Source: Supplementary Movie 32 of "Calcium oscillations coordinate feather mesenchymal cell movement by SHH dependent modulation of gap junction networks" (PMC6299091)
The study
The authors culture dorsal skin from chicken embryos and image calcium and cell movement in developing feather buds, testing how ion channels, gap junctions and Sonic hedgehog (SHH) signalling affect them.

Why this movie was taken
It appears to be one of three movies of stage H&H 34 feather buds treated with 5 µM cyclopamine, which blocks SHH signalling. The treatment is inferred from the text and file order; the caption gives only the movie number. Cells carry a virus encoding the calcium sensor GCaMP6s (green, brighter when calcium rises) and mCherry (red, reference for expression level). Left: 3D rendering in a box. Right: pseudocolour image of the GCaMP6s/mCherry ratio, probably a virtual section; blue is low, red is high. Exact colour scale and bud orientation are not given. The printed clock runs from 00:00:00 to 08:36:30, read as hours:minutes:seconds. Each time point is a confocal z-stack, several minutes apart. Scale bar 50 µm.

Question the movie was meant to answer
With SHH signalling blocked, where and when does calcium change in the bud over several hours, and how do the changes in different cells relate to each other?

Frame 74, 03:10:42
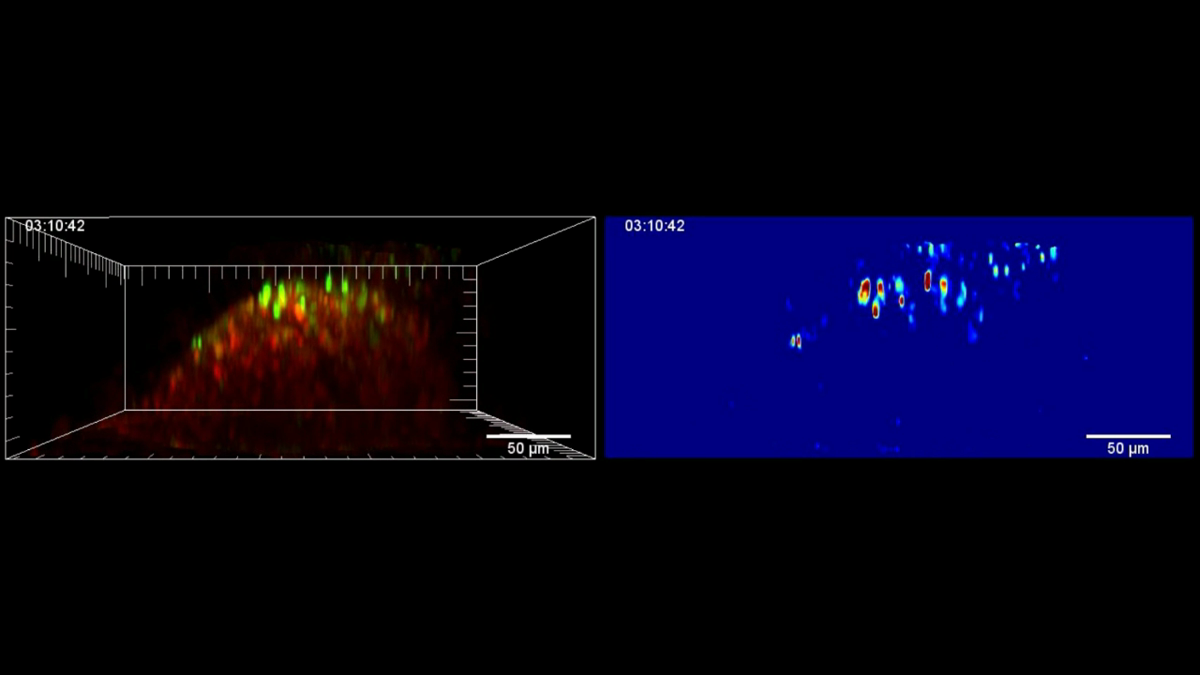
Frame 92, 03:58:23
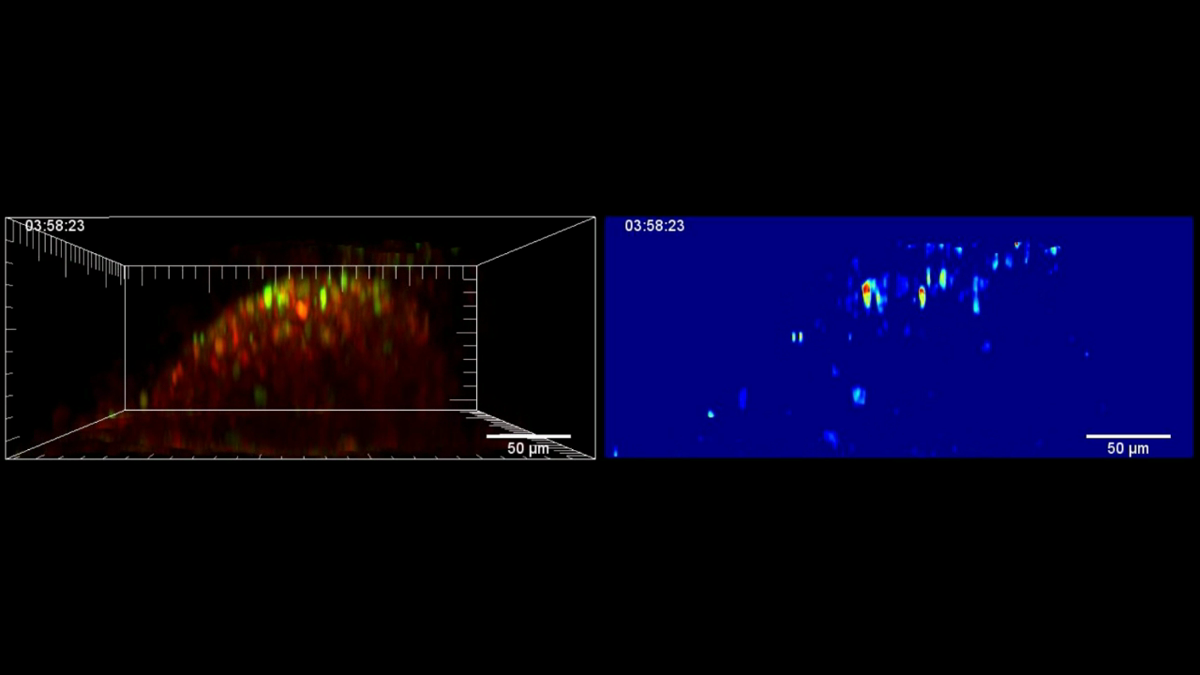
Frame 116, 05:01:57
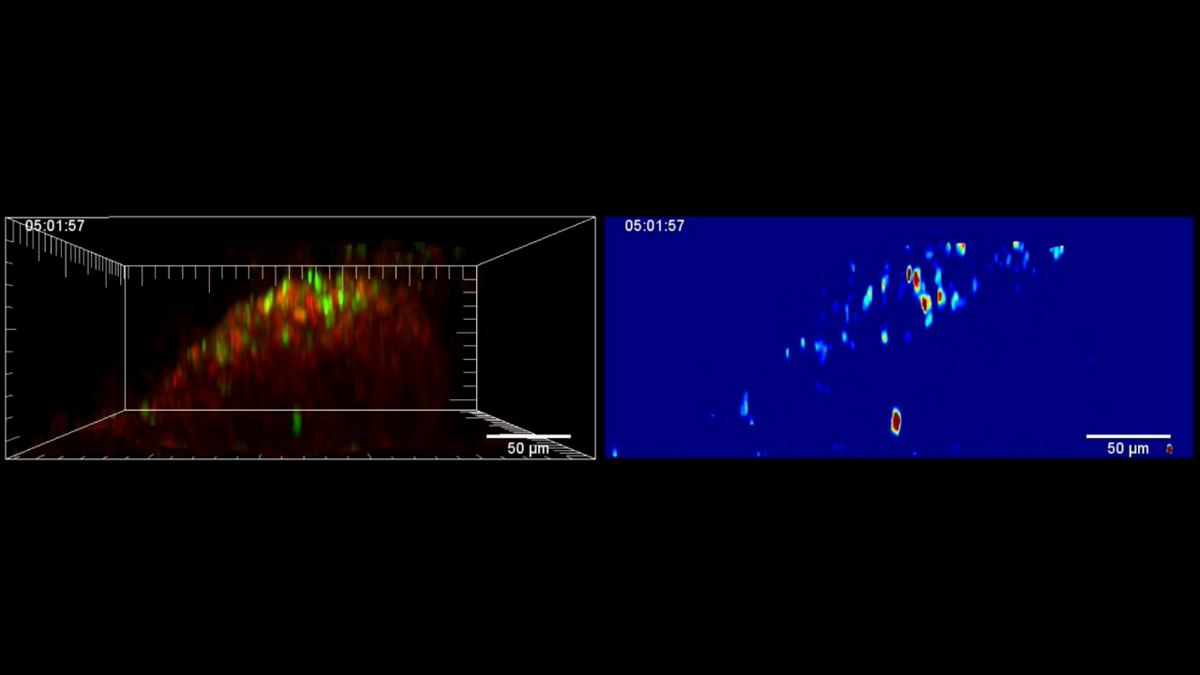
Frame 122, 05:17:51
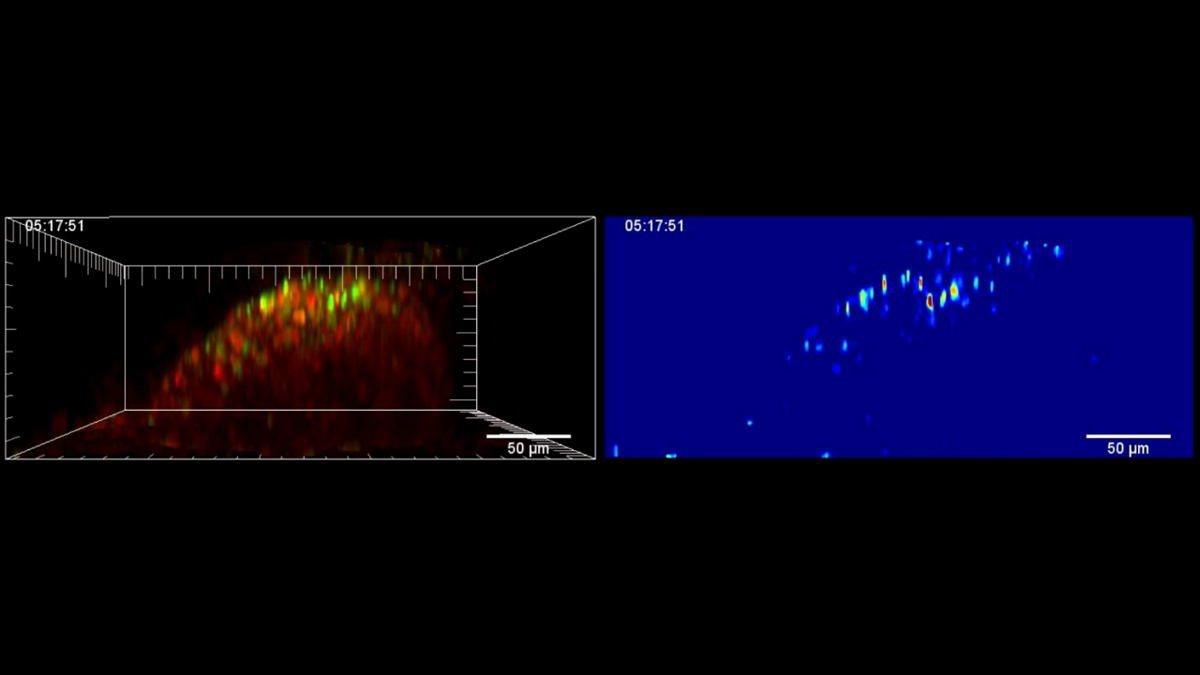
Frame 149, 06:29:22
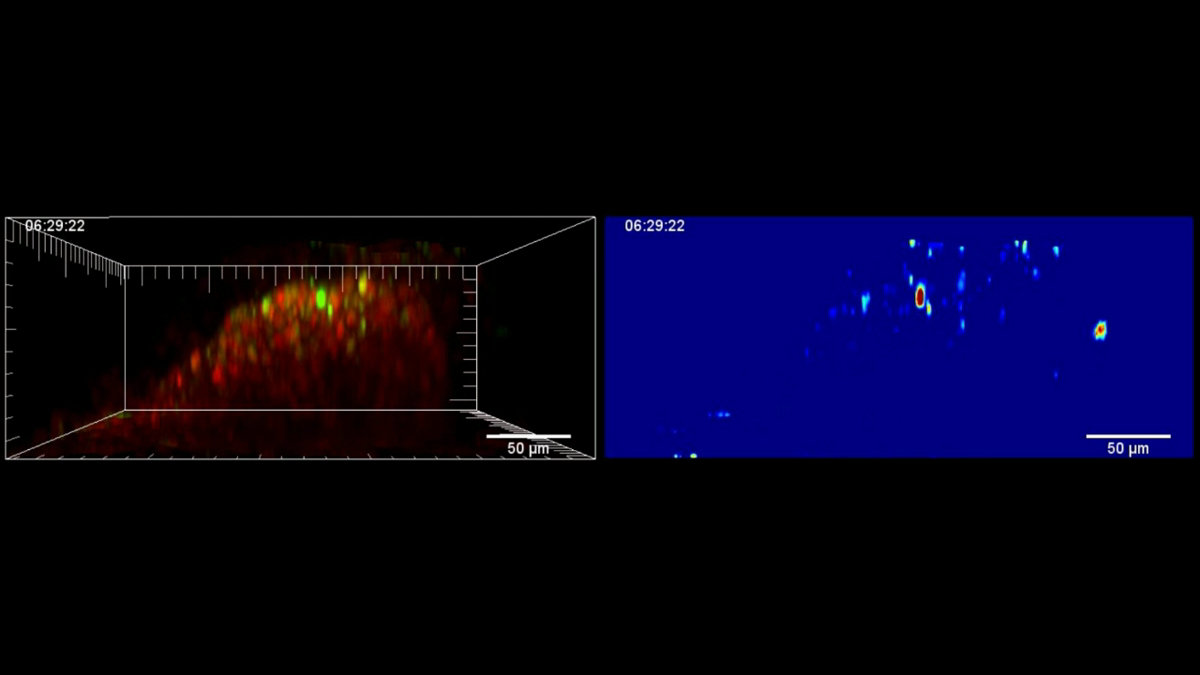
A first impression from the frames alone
An mCherry-rich cell stands out as a compact ovoid for about three hours at low ratio, surges in calcium, then loses both reporters. From about 02:38 this cell stands out as a compact ovoid and keeps a low GCaMP6s/mCherry ratio while neighbours flare. It starts to rise at 05:49:38 and is very bright at 06:05:31. The notes record a larger and a smaller spot at 06:13:28, and by 06:21:25 both signals are gone from that place. Loss of the reference reporter as well as GCaMP6s argues against simple calcium recovery. Calcium overload can end in lysis or breakup (established knowledge). The long compact phase suggests a cell already committed, for example to apoptosis or a stalled division, with calcium rising only at the end (inference). If so, late calcium surges in this assay may partly report death rather than signalling.

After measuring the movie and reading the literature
A bright cell flares with calcium, then vanishes
In a chick feather bud given an SHH blocker, one strongly labelled cell that had been steady for hours flooded with calcium for about 16-24 minutes and then lost both fluorescent signals, which may mean it died; one similar flare-then-vanish event was found in the untreated bud.

What cannot be tested comes first: these are rendered, compressed movies with no marker of death, so death is an inference.

What is seen is one cell in one bud. A strongly mCherry-labelled cell near the apex stays bright red at low calcium ratio for hours, starts to rise at 05:49:38, is flooded with green at 05:57:34 and 06:05:31, and by 06:21:25 shows neither colour. Red contrast goes 89, 32, 13. At the middle step green remains as a larger and a smaller spot. Stage shift is <=0.1 px, neighbours keep their red, and no similar object appears nearby. The XY section of the same recording shows a disc at the matching x position lit only at the two peak time points, though it has too little red to test mCherry loss.

Three parts of the first reading need narrowing. The cell did not emerge at 02:38 but is traceable from about 02:00, probably 01:00. It does not shrink steadily beforehand, so a long committed phase is unsupported. And the apparent loss of mCherry before GCaMP6s is not secure: strong green can hide red in this rendering, as at another site, red under saturated green varies widely, and the direct test had only three usable flares. Loss of both by 06:21:25 stands.

Death with calcium overload is the best reading, about 60%. Relocation, green neighbours in front, and division remain.

It is rare. It is the only abrupt ending among 36 ended long red tracks. Of 27 flares on bright-red positions three lost their red; two are this cell counted twice and one is unresolved. In the control none of 13 did. The claim that flares report death therefore fails for most flares.

One similar event occurs without drug: in the control bud three dimmer bodies flare for three time points, then lose both colours together. That is 1 of 3 independent recordings; nifedipine and PMA buds showed none, but had few flares. A cyclopamine effect is not supported, and the paper's legend reports less apoptosis with cyclopamine (its figure could not be opened).

The paper reports mosaic or sporadic transients and regional averages, not this cell. The nearest opened work is ferroptosis in culture, where calcium rises before bursting and loss of dye. What is left as new is only an unmarked example in feather-bud tissue, with the practical advice to check that the red channel survives after an isolated flare.

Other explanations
1. Cell moved or was extruded within about 8-16 min (about 18%). For: last spots sit a few pixels higher; the control bodies also shift. Against: stable for hours; no red ovoid within 45 px; whole-volume view. Deep or occluded relocation cannot be excluded without raw stacks.
2. Division (about 8%). For: two spots at f144. Against: unequal; both gone one time point later, whereas daughters should keep about the mother's mCherry concentration.
3. Green cells passing in front at f144, the red cell lost separately (about 9%). For: green can hide red here. Against: the green peak is centred on the red cell at f138-141, and red is still absent after green has gone.
4. Pure rendering or saturation fault (about 5%). Against: XY section shows the same flare end in green.
5. Engulfment after death: a variant of the main reading, untested.
6. Splice, drift, bleaching: rejected; shifts <=0.1 px and wide-box red falls slowly.

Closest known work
Nearest: PMC8167089 (passages opened), ferroptosis in cultured cells: sustained Ca2+ rise and rounding precede bursting, with loss of Ca2+ signal and Fluo-4 dye. Same: calcium up, then signal gone. Differs: induced death, dye, dish, permeability marker. Left as new: only that a similar sequence is seen, unmarked, in a feather-bud explant.
PMC6294780 (passages opened): pyroptosis in macrophages; early Ca2+ influx before membrane rupture. Differs in cell and trigger.
PMC11232372 (passages opened): GCaMP-filled neurons and propidium iodide-positive cells correlate in brain slices. Same: bright GCaMP as a damage sign in cultured tissue. Differs: neurons, trauma, no vanishing event in passages read.
PMC4510484 (one passage opened): single-cell calcium spikes in Drosophila gastrula, not tied to death there.
PMC6299091 (source; passages opened): TUNEL counts, no live death events.
PMC10987646 (abstract only): NINJ1 and membrane rupture in ferroptosis.

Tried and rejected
Red-track scan for abrupt ends: finds this case; lists 13 abrupt ends in the other three recordings. The eight viewed have no flare; several are drift across the drawn grid or tissue edge. This scan missed the control three-body event because its tracks are short. Flare scan: five low-red entries in this movie; two are this cell, the other three (341,297; 276,310; 220,348) are crowded, overlapping or moving cells on viewing, unresolved rather than excluded. Masking test: too few usable flares (3) to decide. Compaction before the surge: not found. Division: unlikely. Supplementary Fig. 9 image: could not be opened.

